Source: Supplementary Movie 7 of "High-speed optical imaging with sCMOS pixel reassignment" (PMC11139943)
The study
The authors build sHAPR, in which a fibre bundle rearranges a 20 × 40-point microscope image into a thin strip so that an sCMOS camera can record it at very high frame rates. They test it on flowing cells, cardiomyocytes and neurons.

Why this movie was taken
It shows recordings of one cultured rat hippocampal neuron (21-28 days in vitro) loaded with the calcium dye Fluo-4 (brighter when calcium rises) and stimulated by an electrical field pulse. Title cards separate three sequences, shown one after another: (1) raw widefield fluorescence, 100 Hz, one stimulation; (2) sHAPR, 25.6 kHz, one stimulation, time-filtered and shown as change in fluorescence (F/F0); (3) sHAPR, 40 stimulations averaged, then processed the same way. In the late frames, coarse red, yellow and white squares lie over a grey image; they are probably the F/F0 signal, but the colour scale is not given. The last frame is labelled 0.004x speed and 37.64 ms. The scale bar length is not stated in the available text.

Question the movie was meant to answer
How does the calcium signal change after a stimulus, when and where, and how do single and averaged recordings compare?

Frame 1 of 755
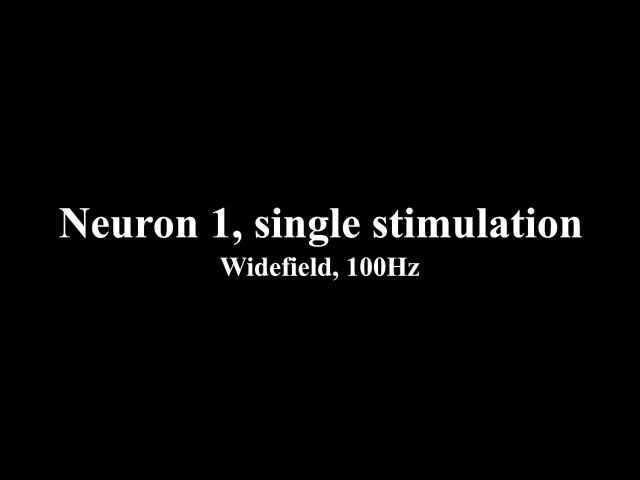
The system is a cultured rat hippocampal neuron, three to four weeks in vitro, an age by which such cells usually have branched dendrites, an excitable axon and working synapses. At rest, a neuron's pumps and exchangers hold free cytosolic calcium near 100 nM, over ten thousand times below the level outside. A field pulse depolarises parts of the membrane. If that reaches threshold, voltage-gated sodium channels fire an action potential, which spreads through the axon and back into the soma and dendrites. Voltage-gated calcium channels open mainly around the spike's peak and repolarisation, so calcium enters within a few milliseconds. Buffers, pumps and exchangers then clear it over tens to hundreds of milliseconds or longer. Fluo-4 binds the incoming calcium and brightens, but it also buffers calcium, so its signal is a delayed, smoothed report of the spike rather than a voltage trace.

The experiment asks where and how soon calcium rises after one pulse. At 100 Hz, one sample every 10 ms can show that the neuron responded but will probably miss the order of the rise between compartments.

The neuron's state is still unknown: this frame only announces the single-stimulation widefield sequence and shows no cell, resting fluorescence or response.

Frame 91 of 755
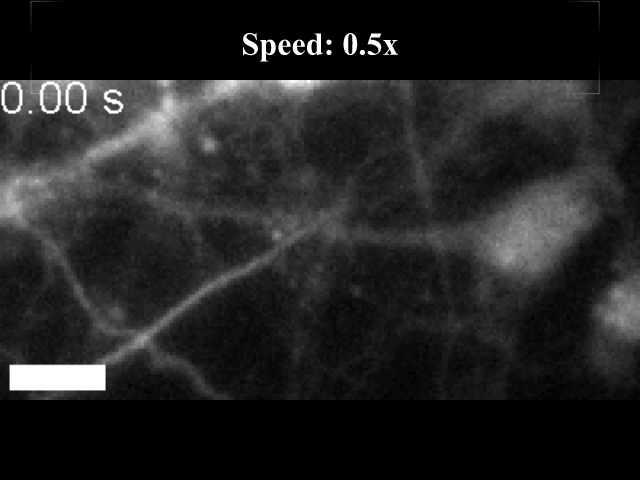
The neuron is probably at or near its resting calcium level here. The clock reads 0.00 s, but no stimulus marker is visible, so this single image cannot show whether the pulse has arrived. Fluo-4 already outlines a plump soma and the tapering process leaving it, probably a dendrite, which runs into a web of thinner neurites. A second cell body and a brighter, thicker process lie nearby, so this is part of a network and several cells share the field. The pulse could excite many of them directly, and synaptic input could add calcium later unless transmission is blocked.

The brighter process does not necessarily hold more calcium: raw Fluo-4 intensity also depends on dye loading, the thickness of the cell and out-of-focus light. The thin, straight neurite could be an axon or a slender dendrite; shape alone does not settle it. A response would be a rise from each compartment's own baseline, and none can be judged yet.

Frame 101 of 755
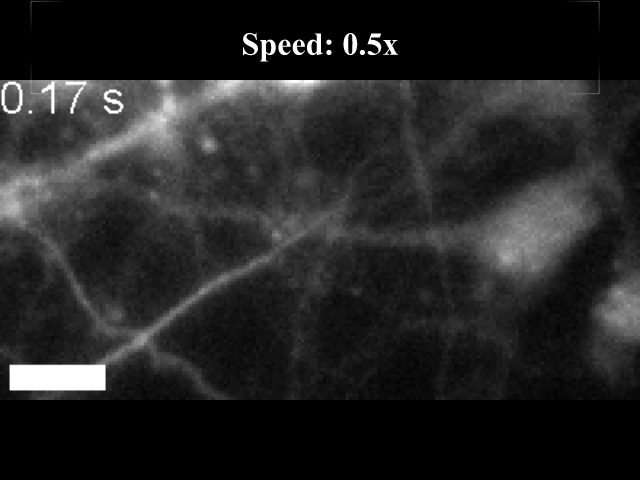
The neurons hold their calcium steady over these first 0.17 s. Fluo-4 in the soma, its tapering process and the brighter neighbouring process changes no more than the frame-to-frame flicker, so calcium leaking in is probably being matched by extrusion and by uptake into the endoplasmic reticulum.

This supports the earlier reading of a resting baseline. In similar neurons, a spike-evoked Fluo-4 signal rises within about 10-20 ms and outlasts the spike by hundreds of milliseconds, so a strong response would span several of these frames. The pulse probably has not yet arrived. A single action potential could still be hidden, though, especially in the soma, where calcium entering through the surface is diluted in a large volume and raw fluorescence may rise by only a few per cent. No large spontaneous burst is visible in the network either, which leaves a quiet reference for judging a later rise.

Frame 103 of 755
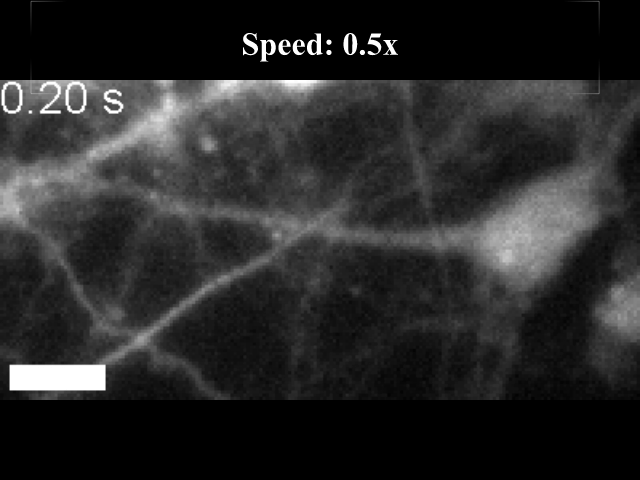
The neuron has fired: within 30 ms, Fluo-4 brightens by roughly a third in the soma and nearly half in the tapering process, along its whole visible length, and in processes above and below the cell body that barely showed before. Buffered calcium diffuses only a few micrometres in that time, much less than the length of process that lit up. Calcium therefore probably entered locally all along the membrane, through voltage-gated channels opened by an action potential spreading electrically into the dendrites. Release from internal stores may add to it. The timing fits the field pulse, though no stimulus marker confirms it, and one spike cannot be told from a short burst.

The thin straight neurite, the thick bright process and the second cell body show no comparable rise, so the response is largely confined to this neuron and its branches. The straight neurite probably belongs to another cell, or carries a rise too small for raw fluorescence to show. With only about three samples in the interval, whether soma or dendrite rose first remains unresolved.

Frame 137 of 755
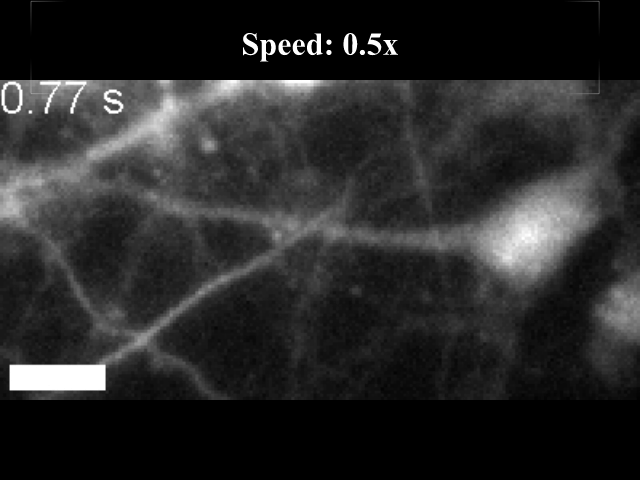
The neuron is already clearing calcium from its dendrites and from most of its soma, while one core inside the soma goes on brightening. Fluo-4 peaks at 0.23 s, at roughly 55% above rest in the outer soma and 65% in the near dendrite, and by 0.77 s both have lost about a quarter to a third of that rise. The slender processes above and below the soma and the side branch lose about 40-45%. Thin processes have much membrane for little volume, so pumps and exchangers can empty them faster. All stay clearly above rest.

The core starts lower, about 20% above rest at 0.20 s, climbs to about 60% by 0.45 s and then holds, so it ends brighter than the cytoplasm around it. It is probably the nucleus, though no marker identifies it. In other field-stimulated hippocampal neurons the nuclear rise lags the rest of the cell by a few tenths of a second [PMC9795003], although the nuclear envelope itself may add no measurable delay [PMC1950097]. Calcium probably reaches it by diffusion and leaves slowly because the nucleus has few extrusion routes. Fluo-4 can also shine more strongly in the nucleus, and release from stores around it could contribute. Continued spiking is less likely, because it should have kept the outer soma and dendrites bright. The second cell body still shows no clear response.

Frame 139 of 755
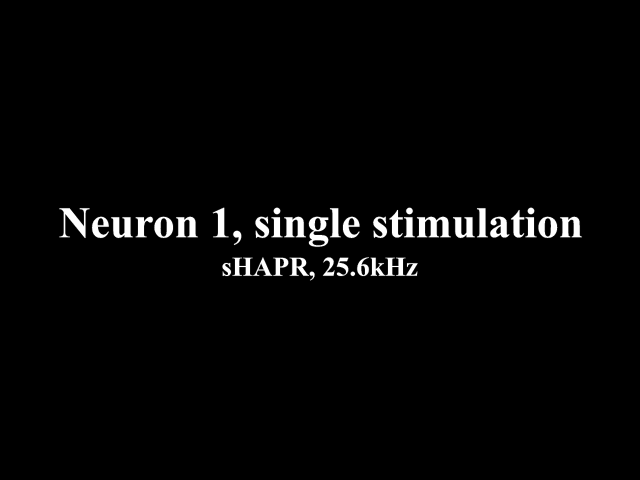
The neuron's recovery has begun but is not followed to its end: at 0.77 s the outer soma and dendrites have lost about a quarter to a third of their rise and the thin branches nearly half, while the somatic core is still at its highest. This trial therefore cannot say how long the cell takes to return to rest. The title card now opens a separate recording of the response to one pulse, and no new calcium change is visible yet.

At 25.6 kHz, samples come about 39 µs apart, against 10 ms before. In other hippocampal neurons, spikes travel back into dendrites at a few tenths of a metre per second, crossing 100 µm in a fraction of a millisecond, and calcium channels open and close within a millisecond or two. The sampling could therefore follow the order of calcium entry that widefield left unresolved. Fluo-4's binding time, the time filter and the few photons per sample will probably blur it. F/F0 should also reduce the effect of differences in dye loading and thickness between compartments.

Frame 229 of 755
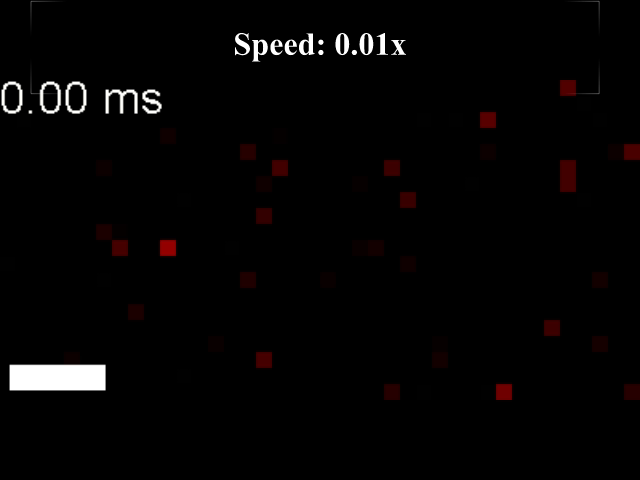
The neuron shows no organised calcium response at the first time point of this high-speed trial, so it is probably still at rest. If the clock starts with the pulse, that is expected: a spike must develop and calcium channels open before Fluo-4 can bind incoming calcium and brighten, which takes a millisecond or more. Nothing marks when the pulse arrives, though.

The weak F/F0 signals at 0.00 ms are mostly single, scattered points that trace neither a soma nor a dendrite. A spike that opens channels along the membrane, as the widefield trial suggested, should raise neighbouring points together. Photon noise is the likelier source, since Fluo-4 emits few photons per 39 µs sample and dividing by a dim baseline magnifies chance differences. Spontaneous synaptic calcium entry or small store releases could also be local, but they usually last many milliseconds, so only signals that persist or recur at the same sites would support them.

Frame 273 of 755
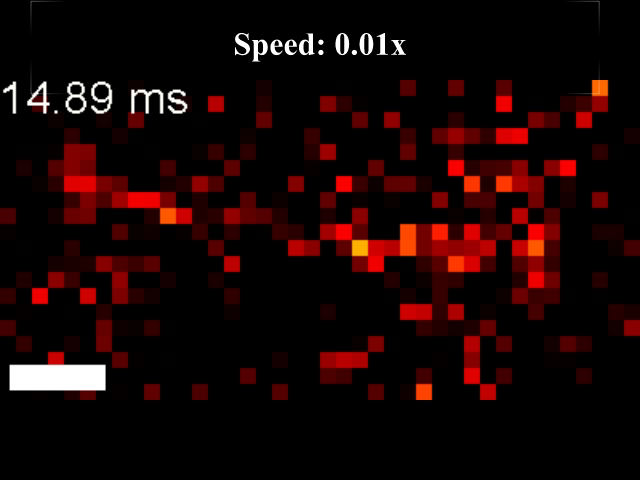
The neuron begins its calcium response about 10-12 ms into this trial. Up to 9.49 ms the F/F0 signals stay scattered and do not recur at fixed sites, which supports reading the earlier ones as noise. By 12.19 ms, neighbouring points line up along an oblique process. By 14.89 ms that line is longer and stronger, and a wider branched or cell-body region at one end has joined it.

Calcium is probably entering through voltage-gated channels opened along the membrane by a spike. The process may show first because its large surface for its volume gives a bigger fractional rise, not because the spike reached it first. A spike would cross such a length in well under a millisecond, so this spread over several milliseconds probably reflects Fluo-4 binding, filtering and local signals emerging from noise. Patchy gaps in the wider region could mean that calcium rises near the membrane before the interior, but noise could produce them too. The pulse time is unmarked, so the true latency is unknown.

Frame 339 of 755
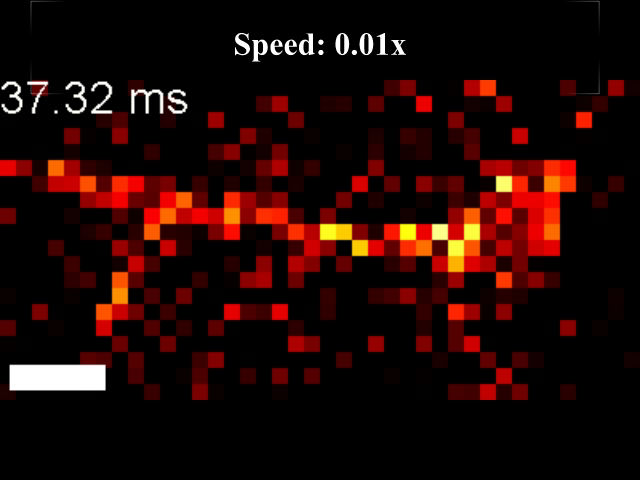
The neuron now holds raised calcium throughout its main process. The line that was broken at 14.89 ms fills in by about 22-26 ms and is still lit at 37.32 ms. A side branch is already visible by about 17-18 ms and recurs at the same sites, so it is a real response that rises along with the main process, as expected if one spike reaches both within a millisecond or so. Calcium channels opened by one spike should have closed by now. The plateau therefore probably reflects slow clearance and calcium held by buffers and Fluo-4, though repeated spiking is possible.

The strongest fractional rise recurs where the process meets the wider region, probably the soma. Its far edge also stays brighter than much of its interior, strengthening the case for entry at the surface before calcium reaches the core. However, a thick soma's large resting fluorescence would also lower its F/F0. A modest dip near 30 ms touches the near dendrite, the soma and unresponsive areas together and reverses, so it probably comes from the recording rather than from calcium leaving the cell.

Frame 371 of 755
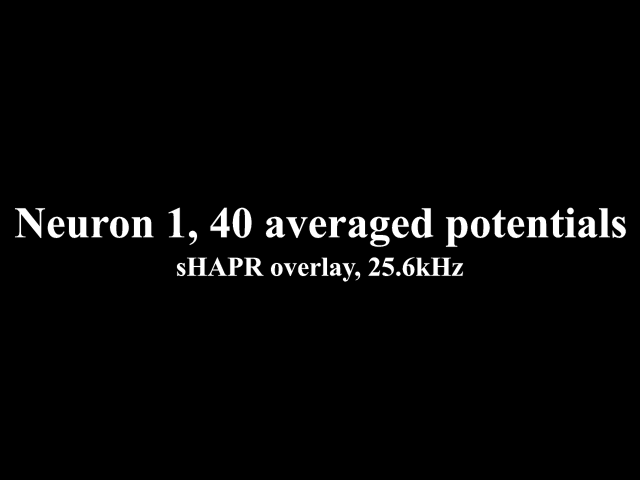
The neuron gains calcium signal across both soma and dendrite late in this trial, some 25-35 ms after the response began. From about 35 to 47 ms the displayed F/F0 climbs about 1.4-fold along the main process and nearly doubles in the soma, at its far edge and in its interior alike. The side branch changes little, and the second cell and empty areas stay quiet, so a change in lighting is an unlikely cause.

Calcium channels opened by one spike should be shut and Fluo-4 binding nearly settled. Diffusion inward from the membrane, a couple of micrometres in this time, could help fill the soma but cannot raise a long dendrite at once. A further spike or synaptic input probably added calcium, or internal stores released it; nothing here separates these. The gain shows that the earlier plateau was only a pause. No recovery is seen before this trial ends.

The next sequence averages 40 responses. Random noise should fall about sixfold, exposing weak branches and onset order, but trial-to-trial differences in spike timing or calcium entry will be blended.

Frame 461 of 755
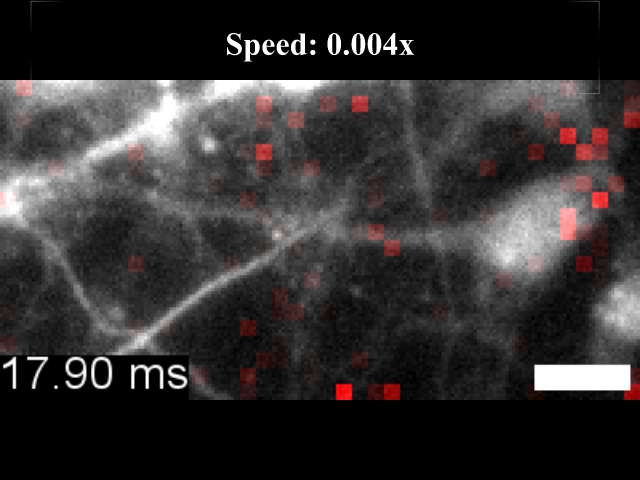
The neuron is probably still at rest, or at most just starting to respond, 17.90 ms into the averaged recording. The F/F0 signals are sparse and fall on dark background as often as on cells. Only two adjoining points touch the tapering dendrite, and the bright thick process and straight neurite show no continuous rise. A loose group at the soma's far edge could be early calcium entry near the membrane, but it spills beyond the cell and needs to persist.

The single trial already had a connected response by 14.89 ms. Variable spike timing would blur an averaged onset by a few milliseconds at most, so the two clocks probably start at different times relative to the pulse, and their latencies should not be compared directly. The grey image probably serves as a fixed anatomical map, so its brightness does not report calcium at this moment.

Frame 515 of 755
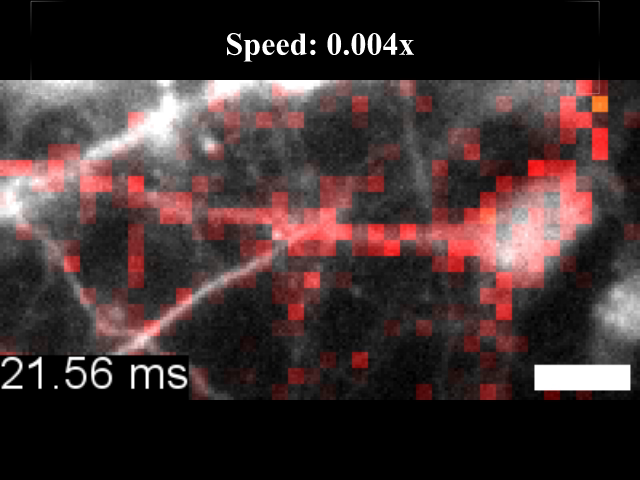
The neuron now takes up calcium along its dendrite and at its soma, but the thin straight neurite responds first. The neurite's F/F0 signal is patchy at 19.10 ms and nearly continuous by 19.77 ms, and it carries on along the same line beyond the point where it crosses the dendrite. The tapering dendrite follows at about 20.3-20.9 ms, and most of the soma only by 21.56 ms. The neurite showed no measurable rise in the widefield trial, so its response is either too small for raw fluorescence or present on only some of the 40 trials.

An early, modest rise would suit an axon, which field pulses can excite directly and whose brief spikes open calcium channels quickly, but its identity and parent cell remain unproven. Its bright baseline may also aid detection, although the equally bright thick process shows no such early line.

The soma again rises most strongly at its edges, fitting surface entry, though resting fluorescence also lowers F/F0 in its thick centre. The averaged rise looks no slower than the single trial's, so spike timing probably varied by no more than a few milliseconds.

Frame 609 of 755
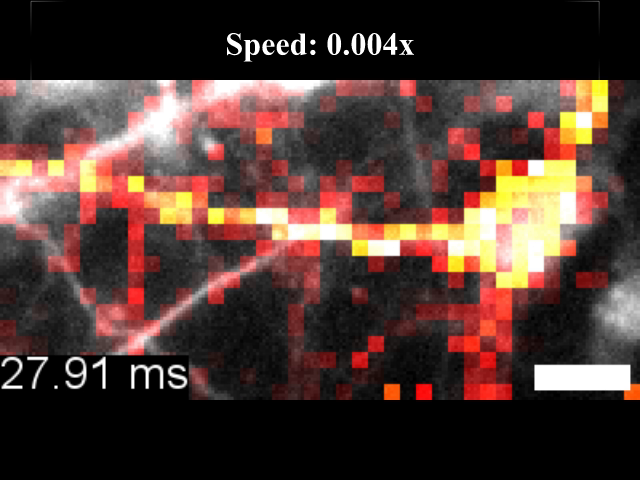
The neuron's calcium response is now strong in its dendrites and has nearly filled the soma signal. By 22.6-23.6 ms, F/F0 climbs steeply in the middle of the tapering dendrite and in the process leaving the soma's far end. The dendrite's distal stretch strengthens over several more milliseconds and nearly catches up by 27.91 ms. That is too slow for a travelling spike, and the rise there is not much smaller, so the distal dendrite probably loads calcium or fills the dye more slowly.

The soma forms a bright rim by 23.6-24.7 ms, which thickens until only a small core lags at 27.91 ms. Entry through the surface explains the rim, but diffusion through buffers should cover only about a micrometre in 4 ms. Much of the apparent inward spread is therefore probably the thick centre's smaller fractional rise crossing each level later.

The straight neurite creeps up to about twice its early level but stays far below the dendrite. This fits modest calcium entry in an axon, though still without proof. The thick neighbouring process begins a weak rise of its own from about 23-24 ms, a few milliseconds after the dendrite. The second cell body stays unresponsive, and no compartment has begun a clear recovery.

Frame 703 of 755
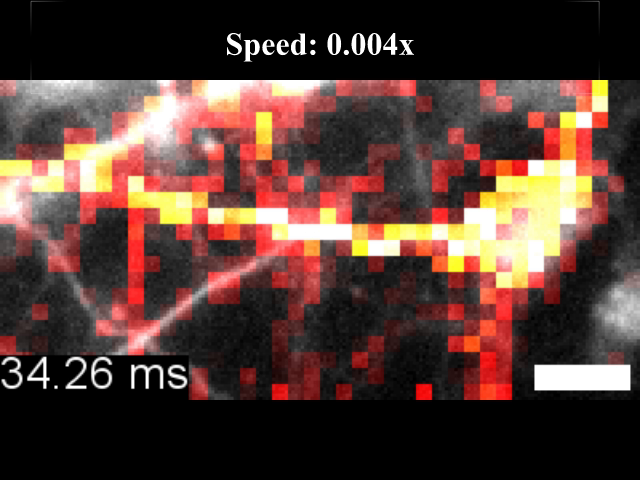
The main neuron has largely reached its calcium plateau, while the thick neighbouring process is still gaining. From 27.91 to 34.26 ms, F/F0 along the tapering dendrite and soma rim changes little apart from a small further gain in the distal stretch, and the soma's lagging core mostly fills in. Entry after one spike should be over, with clearance too slow to show in 6 ms. The strongest points may be at the top of the display range, though, so a further rise or small fall could be hidden.

The thick process, which began rising at about 23-24 ms, strengthens mainly from 29 to 33 ms. It shows best along its dimmer edges, because its bright middle leaves little room on the display. A large volume and high resting fluorescence could slow and shrink its rise, but it stayed near background in the single high-speed trial and showed no clear rise in widefield. It probably belongs to another neuron recruited on only some trials, perhaps through synapses with variable spike times, which would make its averaged rise gradual. Nothing here proves that route.

A short branch above the dendrite flickers but recurs at the same sites, so it probably responds too. It was also quiet in the single high-speed trial, so it may go with the thick process. The straight neurite stays modestly raised, and the second cell body stays quiet.

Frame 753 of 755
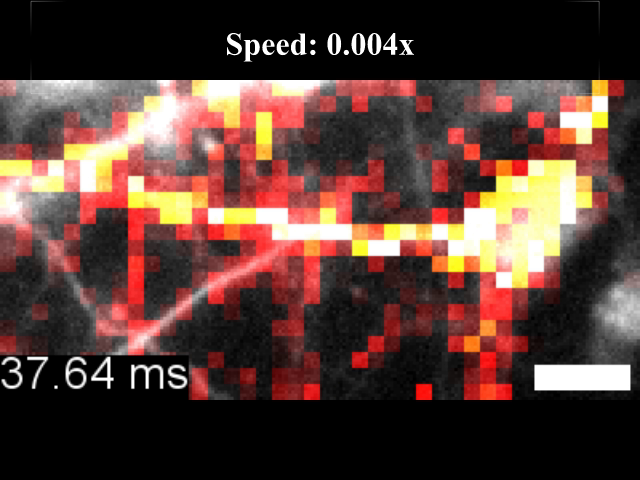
The neuron holds its raised calcium to the end of the recording. From 34.26 to 37.64 ms, F/F0 along the dendrite and soma varies mostly by flicker, as expected if entry has stopped and pumps and exchangers need much longer to clear the load. Whether the thick process has levelled off is unclear: most of its points sit at the top of what the display can show, and some dimmer ones at its edge still climb. Saturated display could hide small changes in the dendrite too.

A few points inside the soma stay weaker at the same sites, and the same area was weak in the single high-speed trial, so this is not random noise. They lie close to the core that brightened late in widefield, where the first rise was also smaller than in the surrounding soma. They probably overlie the nucleus, where calcium arrives slowly, though high resting fluorescence there could also lower F/F0.

Across the sequences, widefield showed that the neuron responded, then began to recover everywhere except its somatic core, with thin branches dimming fastest; single-trial sHAPR caught the rise within milliseconds and a further gain late on; averaging exposed the straight neurite's early response and the slower thick process. Full recovery was never recorded, and neither the spike count nor the neurite's identity is settled.

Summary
A hippocampal neuron keeps resting cytosolic calcium low. When it fires, voltage-gated channels admit calcium along its membrane, and Fluo-4 reports the rise with a lag. In widefield, this neuron was quiet until about 0.17 s. It brightened within 30 ms through the soma, tapering dendrite and thin branches, too far and fast for diffusion, so a spike probably opened channels along the membrane. The signal peaked at 0.23 s. By 0.77 s the outer soma and dendrite had lost a quarter to a third of the rise and the thin branches nearly half, probably through faster extrusion. A somatic core, probably the nucleus, brightened until about 0.45 s and stayed high.

In the single sHAPR trial, a connected signal emerged between 9.49 and 14.89 ms, held to about 33 ms, then climbed again in both dendrite and soma to the end. In the 40-trial average, the straight neurite rose at 19.1-19.8 ms, the dendrite at 20.3-20.9 ms and most of the soma by 21.56 ms. The soma's rim led its core, a thick neighbouring process rose slowly from about 23-24 ms, and signals held to 37.64 ms.

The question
The movie answers this partly. Where calcium rises is clear: the soma and its processes respond strongly and the straight neurite modestly, while the second cell body shows no clear response (frames 103, 515 and 753). When is only partly answered. Widefield places the rise within 30 ms (frames 101-103). A single sHAPR trial resolves it to a few milliseconds amid noise (frames 273-371), and averaging reveals order and weaker processes (frames 461-703). Averaging hides trial-to-trial variation: the thick process is strong in the average but near background in the single trials. Without a pulse marker, latency is unknown, and the two sHAPR clocks may not align. Because detection depends on signal size, the apparent order may not match calcium entry. Widefield shows recovery beginning, fastest in thin branches (frame 137), but no sequence follows it to rest.

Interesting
The straight neurite rises about a millisecond before the dendrite, then creeps up slowly and stays far below it. It could be an axon excited directly by the field. I am fairly confident of the response and its early appearance, and unsure of its identity. Ankyrin-G staining, dye-filling of single cells and reversing the field's polarity would test this.

A few points inside the soma stay weak in both sHAPR sequences, while widefield shows a bright core there building over about a quarter of a second as the surrounding soma fades. Calcium may reach and leave the nucleus slowly, as reported in other field-stimulated hippocampal neurons [PMC9795003]. Confidence is moderate, since high resting fluorescence also lowers F/F0. A nuclear stain, a nucleus-targeted indicator and store depletion would separate diffusion, release and dye effects.

The thick process starts two to three milliseconds after the dendrite and gains slowly, most visibly after 29 ms. Its absence from the single trials suggests a neuron recruited on only some trials, perhaps through synapses. The slow gain is clear, its cause is not. Glutamate-receptor blockers should abolish a synaptic response; single-trial voltage imaging would show whether its spikes are delayed or variable, and whether a second spike explains the main neuron's late gain in the single sHAPR trial.

